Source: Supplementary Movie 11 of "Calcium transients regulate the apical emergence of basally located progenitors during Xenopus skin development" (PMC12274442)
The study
The authors image and perturb intracellular calcium in the developing mucociliary skin of Xenopus laevis embryos. In this tissue, progenitors lying beneath the surface layer move up and insert between the surface goblet cells. They include multiciliated cells (MCCs), ionocytes and small secretory cells, which insert in partly separate waves.

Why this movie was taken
To look at calcium in cell types other than MCCs. The embryo is at stage 24, when MCC insertion is complete and ionocyte insertion is still under way; no drug treatment is mentioned. Magenta is atub:UtrGFP, an F-actin probe driven by an MCC-specific alpha-tubulin promoter, so it marks MCCs. Green is GECO-RED, a genetically encoded calcium indicator, brighter when calcium rises. Ionocytes have no marker of their own here. Single panel, live confocal imaging; the printed clock runs from 0 to 2000 s over 101 frames, so about 20 s per frame. No scale is given.

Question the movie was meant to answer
How does the calcium signal behave over time in the skin at this stage, and in which cells relative to the marked MCCs?

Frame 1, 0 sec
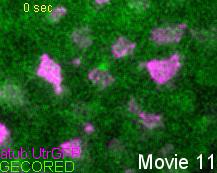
The embryonic skin of Xenopus is a mosaic built in two steps: goblet cells form the outer sheet, and progenitors from the layer beneath climb up, wedge between them at their junctions and expand an apical surface. MCCs, which will beat cilia to move mucus, have finished inserting by stage 24, while ionocytes, which transport ions, are still arriving. Insertion depends on actin-driven protrusion and apical expansion, and in many cells calcium released from the ER or entering through the membrane tunes actomyosin, so the movie asks whether calcium rises in cells other than MCCs while ionocytes insert.

At the start, calcium is low and fairly even across the epithelium, with GECO-RED giving only a dim, grainy signal. MCCs are scattered singly through the sheet; their UtrGFP ranges from strong to faint, probably reflecting uneven expression of the injected construct or cell depth. The exception is one small, compact calcium-high patch touching the edge of a faintly labelled MCC but lying mostly outside its UtrGFP. Its size and position would suit a small cell inserting beside the MCC, perhaps an ionocyte, but with no ionocyte marker a small secretory cell, or a local rise in a goblet cell or MCC edge, remains possible. A single frame cannot show whether this signal is transient or sustained.

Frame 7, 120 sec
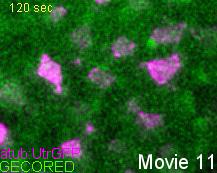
Calcium in the skin comes in brief, repeated local pulses, so the patch seen at the start was a transient. It has faded by 20 s, when a weaker one appears on the other side of the same central faint MCC. A third site, at the edge of the elongated faint MCC facing the triangular strong one, is raised at 40 and 60 s and near baseline at 80 s. At 100 s several sites rise together: the first site again, a weaker spot at the upper tip of the strong MCC with a tail, and a spot in unmarked tissue beyond the triangular MCC. At 120 s the elongated MCC's edge fires, as does a spot in unmarked tissue beyond the lower faint MCC. Recurrence at fixed places suggests separate stationary cells, rather than one moving cell or a wave crossing the sheet.

The pulses beside MCCs lie mostly outside their UtrGFP, two sites touch no marked MCC, and the MCCs themselves show no comparable rise. This favours small unmarked cells. Ionocytes often sit near or against MCCs in this skin (PMC5483018), so they are good candidates, although identity is unproven. Release from ER stores followed by rapid pumping back could produce such pulses, as in other cells, but membrane entry is equally possible. At 20 s sampling, shorter pulses could be missed.

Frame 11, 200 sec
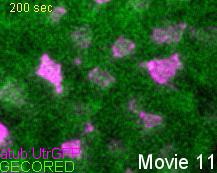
The small cell at the elongated faint MCC's edge holds its calcium up longer than the brief pulses seen earlier, then drops it. Its GECO-RED signal stays high from 120 to 180 s, dipping only slightly at 160 s and strongest at 180 s, and is at baseline by 200 s. This could be several pulses close together or one fluctuating rise of about a minute, and 20 s sampling cannot separate them. Repeated ER release and reuptake would fit, as would intermittent membrane entry. The fall within one frame shows that calcium is cleared quickly.

The site in unmarked tissue beyond the triangular MCC, first raised at 100 s, is strongest at 140 s and fades by 180 s, so it too outlasts a single sample. It lies clear of the nearest marked MCC. An ionocyte or small secretory cell is plausible, but a goblet cell or an unlabelled MCC is not excluded. Neither signal visibly spreads to neighbours, and the marked MCCs keep their shape and show no matching rise, so the activity remains local.

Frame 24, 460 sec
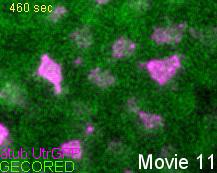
The skin returns to low calcium between isolated pulses, so the activity is sparse and episodic rather than a steady rhythm. The clearest pulse is at 320 s, when GECO-RED lights up a compact patch between two faint MCCs, touching the edge of the central one, at the site that fired at 0 and 100 s. It is absent at 300 s and gone by 340 s, so it lasts less than 40 s. The elongated MCC's edge keeps firing more weakly at 240, 300 and 420 s, each time for one sampled moment, and the unmarked site beyond the triangular MCC is also raised at 240 s. The tailed MCC's upper tip shows small rises at 320 and 420 s.

The strong pulse stays confined to its patch, outside most of the neighbouring UtrGFP and only about a fifth of the central MCC's area. That suits a small unmarked cell, possibly an inserting ionocyte, releasing stored calcium or briefly admitting it and then clearing it. The MCCs keep their positions and broad shapes, as expected of cells that have finished inserting, and no new gap or apical surface is resolved at the pulsing site, so a link to insertion remains a guess.

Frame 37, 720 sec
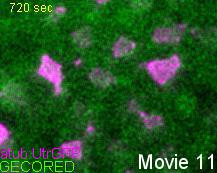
The skin is mostly quiet over these four minutes, but one strong pulse breaks the lull. At 560 s the small cell at the elongated faint MCC's edge lights up about as strongly as it did early on, after slight rises at 520 and 540 s, and is back at baseline by 580 s. At the same moment a smaller rise appears at the upper tip of the tailed MCC, also gone by 580 s. The small step up before the sharp peak would fit release that feeds on itself once a threshold is reached, as store release does in many cells, but membrane entry could look the same. The two sites lie far apart with nothing raised between them, so their coincidence may be chance. The outer side of the central faint MCC is only marginally raised around 620 to 660 s.

A rounded, unmarked area, somewhat larger than a faint MCC and to one side of the lower one, looks brighter than its surroundings throughout. Its level barely changes, so it is probably one goblet cell carrying more indicator rather than a calcium signal.

The MCCs keep their positions and shapes with no calcium rise of their own.

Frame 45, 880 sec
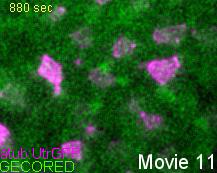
The skin moves from single pulses at different sites to a burst of calcium in several places at once. One site fires at a time at first: unmarked tissue beyond the lower faint MCC at 740 s, the tailed MCC's upper tip at 760 s, the central faint MCC's edge facing the upper faint MCC at 840 s, and the tailed tip again, more weakly, at 860 s. Each is near baseline in the next frame. At 880 s two compact patches flank the central faint MCC. Broader rises appear just below the triangular strong MCC and beyond the lower faint MCC, with a weak one between the central MCC and the small UtrGFP spot below it.

All of these 880 s sites are near baseline at 860 s and rise within one 20 s step. This near-coincidence, like the one around 100 s, argues against wholly independent firing. A shared trigger, such as tissue tension or a diffusible signal, could be involved, but chance clustering is possible, and no wavefront is resolved. The two compact patches suit small non-MCC cells, possibly ionocytes; the broad rise below the triangular MCC covers nearly three times their area and could be a goblet cell.

The MCCs hold their places without a matching rise.

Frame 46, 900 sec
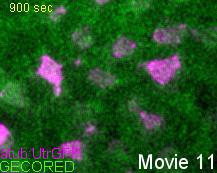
The skin's calcium burst ends almost as abruptly as it began. By 900 s, GECO-RED has dropped to near baseline in one of the two compact patches flanking the central faint MCC, and the broader rises, including the one below the strongly labelled MCC, have faded too. Only the compact patch on the side facing that strong MCC keeps a smaller, weaker spot.

Clearance within about 20 s fits calcium being pumped quickly back into the ER or out across the membrane, as in many cells. The remaining spot probably reflects slower clearance or a longer release at that site, although a second pulse would look the same. The near-simultaneous decline does not strengthen the case for a shared trigger, because independent short pulses that start close together would also end together.

No neighbour brightens as the patches fade, so the signal does not pass on visibly. The marked MCCs keep their places without a clear rise of their own.

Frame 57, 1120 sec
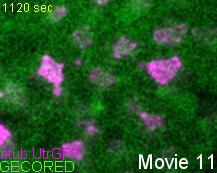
The skin keeps firing after its burst, one site at a time. The last spot beside the central faint MCC fades by 940 s. At 960 s the other edge of that MCC, facing the upper faint MCC, gives one of the strongest pulses so far, gone by 980 s and 80 s after its part in the burst. The tailed MCC's tip is faintly raised at 960 and 1000 s. At 1060 s the central MCC's outer side fires strongly for one sampled moment. The two sites on this MCC can therefore fire separately, which fits two cells, or two ends of one cell signalling locally.

A gentler signal then comes from unmarked tissue between this MCC and the small UtrGFP spot below it, touching neither. GECO-RED there is modestly raised at 1040 and 1080 s, near baseline at 1100 s and clearest at 1120 s. This looks like repeated short pulses, from intermittent calcium release or entry, rather than one sustained rise. A small inserting cell, perhaps an ionocyte, is plausible, but part of a goblet cell is not excluded.

The marked MCCs keep their places with no calcium rise of their own; one corner of the tailed MCC looks slightly sharper by 1120 s.

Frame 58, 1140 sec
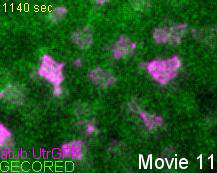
The compact site between the central faint MCC and the small UtrGFP spot below it clears its calcium within one 20 s step. GECO-RED there was at its clearest at 1120 s and is near baseline at 1140 s. Since it had also been near baseline at 1100 s, this peak was a pulse shorter than 40 s, as brief as those elsewhere. Release or entry at this site therefore comes in repeated short episodes, each followed by fast pumping.

As this site falls, a small rise appears just outside the upper tip of the tailed strong MCC, where calcium rose at 560, 760 and 860 s. It lies beyond the UtrGFP edge, which suits a fixed, small unmarked neighbour, perhaps an ionocyte, or a local rise in a goblet cell. The two sites are well apart with no raised signal between them, so nothing indicates that calcium passed from one to the other. The MCC itself holds its place and shows no matching rise.

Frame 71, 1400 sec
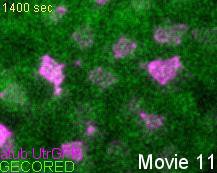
The small site beside the upper tip of the tailed MCC keeps firing at uneven intervals. Its GECO-RED is back near baseline by 1160 s, stronger and compact at 1280 s, at baseline by 1300 s and faintly raised again at 1360 s. Each pulse lasts less than 40 s, with gaps of about 140 and then 80 s. Refilling of ER stores between releases could set such gaps, though intermittent membrane entry would also fit.

Between these pulses, another compact rise appears at 1180 s on the edge of the central faint MCC that faces the upper faint MCC, the site that fired at 320 and 960 s. It is gone by 1200 s. Both sites lie outside the UtrGFP, which favours fixed non-MCC neighbours, perhaps ionocytes.

The tailed MCC is not quite static: the corner facing the small UtrGFP spot near it draws out into a short point, and its tail narrows at the neck. Actin may still be reorganising at the edges of this inserted cell, although a slight change of focus could contribute. The other MCCs keep their shapes, and no marked MCC shows a calcium rise of its own.

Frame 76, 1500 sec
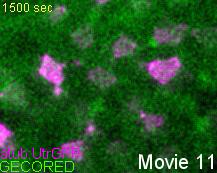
The skin goes quiet for about a minute, then produces another cluster of calcium rises. Little changes through 1440 s. At 1480 s a small pulse returns at the upper tip of the tailed MCC, about 120 s after its last faint rise, and it has gone by 1500 s. The gaps at this site have ranged from about 80 to 140 s recently, which suggests an excitable cell firing irregularly rather than a fixed-period clock.

By 1500 s GECO-RED is raised in a bright, compact patch at the edge of the elongated faint MCC facing the triangular strong MCC, a site that last fired strongly at 560 s. A softer rise reappears between the central faint MCC and the small UtrGFP spot below it. Two more occur in unmarked tissue, beyond the lower faint MCC and, weaker, beyond the triangular MCC; both places fired early in the movie.

A further cluster, after those near 100 and 880 s, makes a shared trigger somewhat more plausible, but chance remains possible and no wave links the sites. The compact patch suits a small non-MCC cell, perhaps an ionocyte; the softer rises could be goblet cells or deeper cells. The marked MCCs show no matching rise; only the tailed MCC's corner continues to draw out.

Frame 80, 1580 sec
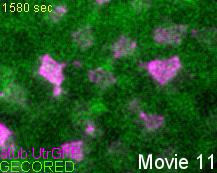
The cluster breaks up at different rates, so each site seems to set the timing of its own calcium signal. GECO-RED at the elongated faint MCC's edge and beyond the lower faint MCC drops to near baseline by 1520 s, but both rise weakly again at 1540 s, and the elongated MCC's edge is clearly raised at 1560 s before falling by 1580 s. The site between the central faint MCC and the small UtrGFP spot weakens at 1520 s, is compact again at 1540 s, and is broader and brighter at 1580 s. It has now stayed at or above baseline for 80 s without fully clearing, which suggests repeated ER release or membrane entry in the same cell or small group of cells.

At 1580 s a patch appears on the central faint MCC's edge facing the upper faint MCC, the site that pulsed at 320, 960 and 1180 s. This recurrence again favours a fixed neighbour, perhaps an ionocyte.

The uneven decay and staggered pulses weaken the case for a trigger that acts on all sites at one instant, though a shared period of raised excitability would still fit. The marked MCCs hold their places and show no matching rise.

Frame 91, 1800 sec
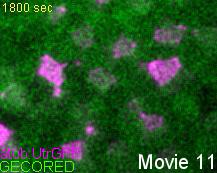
The skin gives one more group of pulses and then returns to low calcium. At 1600 s the patch seen at 1580 s on the central faint MCC's edge is already gone, but that MCC's outer side, the elongated faint MCC's edge and, more weakly, unmarked tissue beyond and below the triangular MCC are raised. The compact pulses are over by 1620 s. These sites again fire within a frame of each other, now with the elongated MCC's edge on its third rise in 100 s, so the tissue seems to pass through a spell of raised activity rather than one synchronous event.

The site between the central MCC and the small UtrGFP spot outlasts them: GECO-RED is still bright at 1620 and 1640 s, weaker and patchy at 1660 to 1700 s, and near baseline by 1720 s. Counting from 1500 s, it was active for about 200 s with fluctuations, then declined gradually. Dwindling repeated ER release or membrane entry, in one cell or a few adjoining cells, could explain this.

No clear new pulse appears from 1720 to 1800 s. The marked MCCs hold their places without a calcium rise; the tailed MCC's drawn-out corner now forms a thin spike pointing at the small UtrGFP spot near it.

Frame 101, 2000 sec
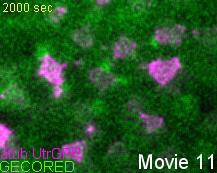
The skin ends its quiet spell with a wide burst of calcium, centred on sites that have fired before. Apart from a small rise at the tailed MCC's upper tip at 1860 s and a compact pulse beyond the triangular MCC at 1900 s, largely gone by 1920 s, GECO-RED stays low through 1960 s. The tailed MCC's tip begins to rise at 1980 s. By 2000 s it is strongly raised, together with two patches on the central faint MCC's edge, the elongated faint MCC's edge, a softer patch beside the tailed MCC's tail where no pulse had been clear before, and a weak one between the central MCC and the small UtrGFP spot.

Such broad near-coincidence, after those near 100, 880, 1500 and 1600 s, supports the shared-trigger idea: tissue tension or a diffusible signal might prompt excitable cells together. No wave is resolved, and chance is not excluded.

The marked MCCs show no matching rise, although the tailed MCC keeps its new spike and beaded tail. Over the movie, calcium activity is thus local, recurrent and mainly outside the MCCs, probably in small neighbours such as ionocytes, whose identity and insertion remain unshown.

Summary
The stage 24 skin is a mosaic in which unmarked spots, mostly small, raise calcium briefly while the inserted MCCs show no matching rise. The central faint MCC's edge pulses at 0, 100, 320, 840, 880, 960, 1180, 1580 and 2000 s. The elongated faint MCC's edge is raised from 120 to 180 s and fires again at several later times, strongly at 560 and 1500 s. The tailed MCC's upper tip fires irregularly throughout, clearest at 760, 1280 and 2000 s. The site between the central MCC and the small UtrGFP spot is raised intermittently at 1040–1120 s and, with fluctuations, from 1500 to 1700 s. Several sites rise together near 100, 880, 1500, 1600 and 2000 s.

Most pulses fill a single sampled frame, so they last under 40 s. ER release or membrane entry followed by fast clearance probably produces them, but the source is untested. No wave is resolved, and MCC positions are stable.

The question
The movie answers this partly. It is clear on timing: calcium signals are local, transient and irregular, and they recur at fixed sites, as the central MCC's edge shows. It is fairly clear on place: the patches lie mostly outside UtrGFP, often touching an MCC (0, 560, 2000 s) but sometimes clear of one (140, 1120, 1900 s). The quiet frame at 460 s gives the baseline. Cell identity is not resolved. Ionocytes are the best candidates, because they are still inserting and often lie near or against MCCs, whereas small secretory cells are reported to insert later, at stages 27–30 (PMC5483018). Goblet cells, deeper progenitors and unlabelled MCCs remain possible. At stages 21–22, by contrast, most calcium bursts were reported in MCCs, with occasional ones in other intercalating cells (PMC11942550). Silent MCCs here would fit a shift to later-inserting cells. No insertion event is seen, so the movie does not link calcium to insertion.

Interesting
1. Sites differ in signal duration and size: the central MCC's edge gives compact pulses of one frame, the elongated MCC's edge can stay raised for about a minute, and the site below the central MCC was active for about 200 s over a broader patch. This could reflect different cell types or insertion stages. I am moderately sure of the difference. Faster imaging with membrane and ionocyte (foxi1-driven) reporters, plus separate blocks of ER release and membrane entry, would test it.

2. Co-firing may be more than chance. Before the final burst, three or more of eight sites are raised together in four frames (100, 880, 1500 and 1600 s), against about one expected when each site's record is shifted at random in time. Tension or extracellular ATP could be the shared trigger. My confidence is low to moderate, because the sites were chosen from this same movie and each fires only a few times. Longer recordings, then purinergic block or controlled stretch, would test it.

3. The tailed MCC changes shape slowly. From about 1120 s one corner draws out into a thin spike, about a third of the cell body's width long by the end and pointing at the small UtrGFP spot, while its tail narrows at the neck and becomes beaded. It could be actin remodelling after insertion, reshaping by neighbours, or a shift in focus; I am fairly sure of the change but not of its cause. Z-stacks with a membrane marker would separate these.

